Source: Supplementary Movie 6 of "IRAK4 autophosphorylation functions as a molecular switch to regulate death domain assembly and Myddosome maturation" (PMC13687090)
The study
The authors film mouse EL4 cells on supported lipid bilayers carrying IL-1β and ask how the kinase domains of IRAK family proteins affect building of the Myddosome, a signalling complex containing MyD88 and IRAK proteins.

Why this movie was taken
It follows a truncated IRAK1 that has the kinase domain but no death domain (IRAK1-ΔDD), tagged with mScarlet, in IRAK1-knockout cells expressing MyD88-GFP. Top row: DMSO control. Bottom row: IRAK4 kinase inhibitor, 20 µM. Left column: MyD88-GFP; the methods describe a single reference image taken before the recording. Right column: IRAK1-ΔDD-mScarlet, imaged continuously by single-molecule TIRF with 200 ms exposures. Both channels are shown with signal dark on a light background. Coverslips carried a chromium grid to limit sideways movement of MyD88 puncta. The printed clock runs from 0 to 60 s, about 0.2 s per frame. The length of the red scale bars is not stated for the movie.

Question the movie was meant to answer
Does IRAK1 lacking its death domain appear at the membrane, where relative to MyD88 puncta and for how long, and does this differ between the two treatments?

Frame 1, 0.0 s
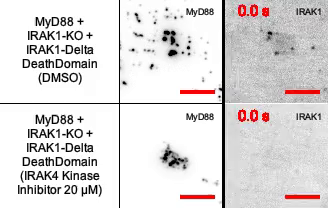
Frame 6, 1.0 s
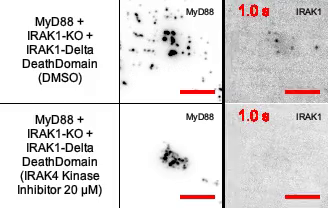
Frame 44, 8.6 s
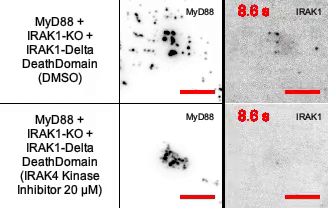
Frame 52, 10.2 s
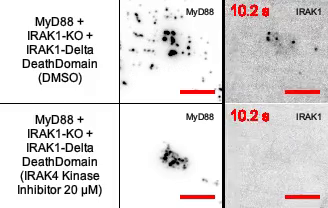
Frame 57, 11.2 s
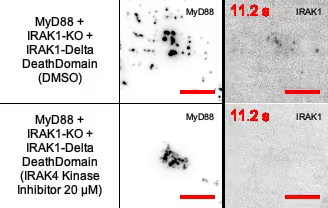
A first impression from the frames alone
IRAK1-ΔDD docking capacity appears not to scale with MyD88 assembly size. Seen: the large clusters are much bigger and more intense in MyD88, yet are occupied in only about half the frames, against about a fifth for the two busiest small puncta. When occupied, small puncta can rival large clusters (10.0-10.2 s, 15.4 s, 29.0 s). Inference: most MyD88 in a large cluster may offer no usable site, with docking limited by active or phosphorylated IRAK4, or by accessible surface. Display saturation of MyD88 prevents a quantitative ratio.

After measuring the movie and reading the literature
Docking grows with cluster size; exact law unresolved
In the one cell that could be measured, bigger MyD88 clusters did receive more visits from the truncated kinase IRAK1, but whether visits keep full pace with size could not be decided.

The IRAK1 kinase domain, stripped of its death domain, visits MyD88 clusters briefly. The first reader saw that very large clusters were occupied in about half the frames and two small puncta in a fifth, and inferred that docking does not follow cluster size. What follows rests on one DMSO cell with 11 MyD88 puncta; no other movie carries this construct, and IRAK4, phospho-IRAK4 and unsaturated MyD88 were not available, so the proposed mechanism is untested.

The percentages can be reproduced: 47-54% against 20-21% at one threshold, but 68-90% against 58-64% at a more sensitive one. Docking itself is real. It sits on MyD88, drift is at most 0.3 pixel, no frames repeat, and bleed-through cannot explain it. The inhibitor cell has 4 strong detections against 1,517, although its display scaling may differ.

Docking does rise with size: 5 of 5 large clusters exceed 6 of 6 small ones, and load follows saturation-corrected MyD88 with rho 0.82-0.89. Two things hid this. Occupied-frame percentages compress clusters with several sites, and the comparison used the two busiest of six small puncta. Against all six, large clusters carry 0.74-1.56 times the load per MyD88, every interval including one; against the busiest two, 0.41-0.86. Synthetic docking with no, square-root or linear size dependence was recovered correctly, so the method can see a shortfall.

Whether docking keeps full pace with size is undecided. Several measurements go against strict proportionality: without two near-silent edge puncta the slope is 0.63 (0.30-0.99) at the most sensitive threshold, though 0.96-1.05 at stricter ones; among the five large clusters it is only 0.00-0.59; simple photometry gives 0.73; and docking in the largest cluster is confined to part of its displayed area. Excess temporal variance gives 1.07 (0.51-1.85). With the observed scatter, square-root and linear laws overlap. Clipped MyD88 and merged spots could produce part of the flattening.

Puncta of similar MyD88 range from 0 to 20% occupancy, which would fit uneven phospho-IRAK4, but the silent one is toward the footprint edge.

The paper reports events per cell and dwell times; I found no analysis by punctum size in text, Methods or the supplementary pages viewed. The Fig. 4 image could not be opened. Nearest known: TRAF6 recruitment to MyD88 puncta rises and plateaus with Myddosome number. Verdict: correct percentages; 'does not scale' is a readout and selection artefact, while a milder shortfall in the largest clusters remains possible.

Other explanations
(a) Rises with size but less than proportionally (limited active IRAK4, perimeter, accessible surface): about 45%. For: near-flat occupancy among the five large (slope 0.00-0.59), 4 SD slope CI 0.30-0.99, local-ring photometry slope 0.73, the largest cluster's excess variance the lowest of the five (7,574 against 12,199-17,168), and detections in it confined to SD 0.5-0.8 px against cluster SD 2.4-2.8 px. Against: higher-threshold and variance slopes near 1; load ratio per perimeter 1.2-2.4. Display blooming of MyD88 and merging of nearby IRAK1 spots could create part of the 'for' evidence. (b) Independent of size: about 10%. Injection predicts a per-MyD88 ratio of 0.16-0.19; observed 0.62-1.56, though scatter allows up to 0.61-0.73. (c) Phospho-IRAK4 or IRAK4 content varying between puncta, on top of size: compatible with either law and untested. Three puncta of similar MyD88 (1,559, 1,812, 1,785) have occupancy 0.20, 0.04, 0.00, but the silent one is toward the footprint edge, so cell contact could explain it. (d) GFP bleed-through: rejected as the main source; seven bright or moderate MyD88 puncta outside the footprint give -4 to 6 grey levels per pixel against 17-30 for the nine docking puncta.

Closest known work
PMC10561168 (opened), same laboratory and cell system: percentage of MyD88 puncta positive for TRAF6 rises with Myddosomes per punctum and plateaus (8.7, 47.7, 77.8, 88.7, 88.9%), calibrated to single GFPs. Same: recruitment to MyD88 puncta rises with size, with a yes/no readout that saturates. Differs: TRAF6/HOIL1 rather than the isolated IRAK1 kinase domain; fraction positive rather than repeated brief docking. Left as new: only the size relation of IRAK1-ΔDD docking, in one cell, exponent unresolved. PMC8105725 (opened): MyD88 oligomers above four recruit IRAK4 and IRAK1; a threshold for full-length proteins. PMC13687090 (source, opened): docking per cell. PMC9718779 (not opened, abstract): LAT condensates, different system.

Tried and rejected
Local-ring mean photometry gave slope 0.73-0.84, which goes against linear scaling; given low weight because the IRAK1 haze (about 20-26 grey levels) ends beside several clusters and biases the ring. Fixed-haze photometry gave negative values for some puncta and was dropped. Raw display area rejected as size because of clipping; censored fits are rough (rms 6-27 grey levels). My first slopes of 1.27-1.51 at low thresholds were inflated by two near-silent edge puncta and are superseded by n=9 slopes of 0.63-1.05. Onset counts rejected as a rate because long overlapping runs hide arrivals. Drift, repeated frames and bleed-through checked and rejected as causes.

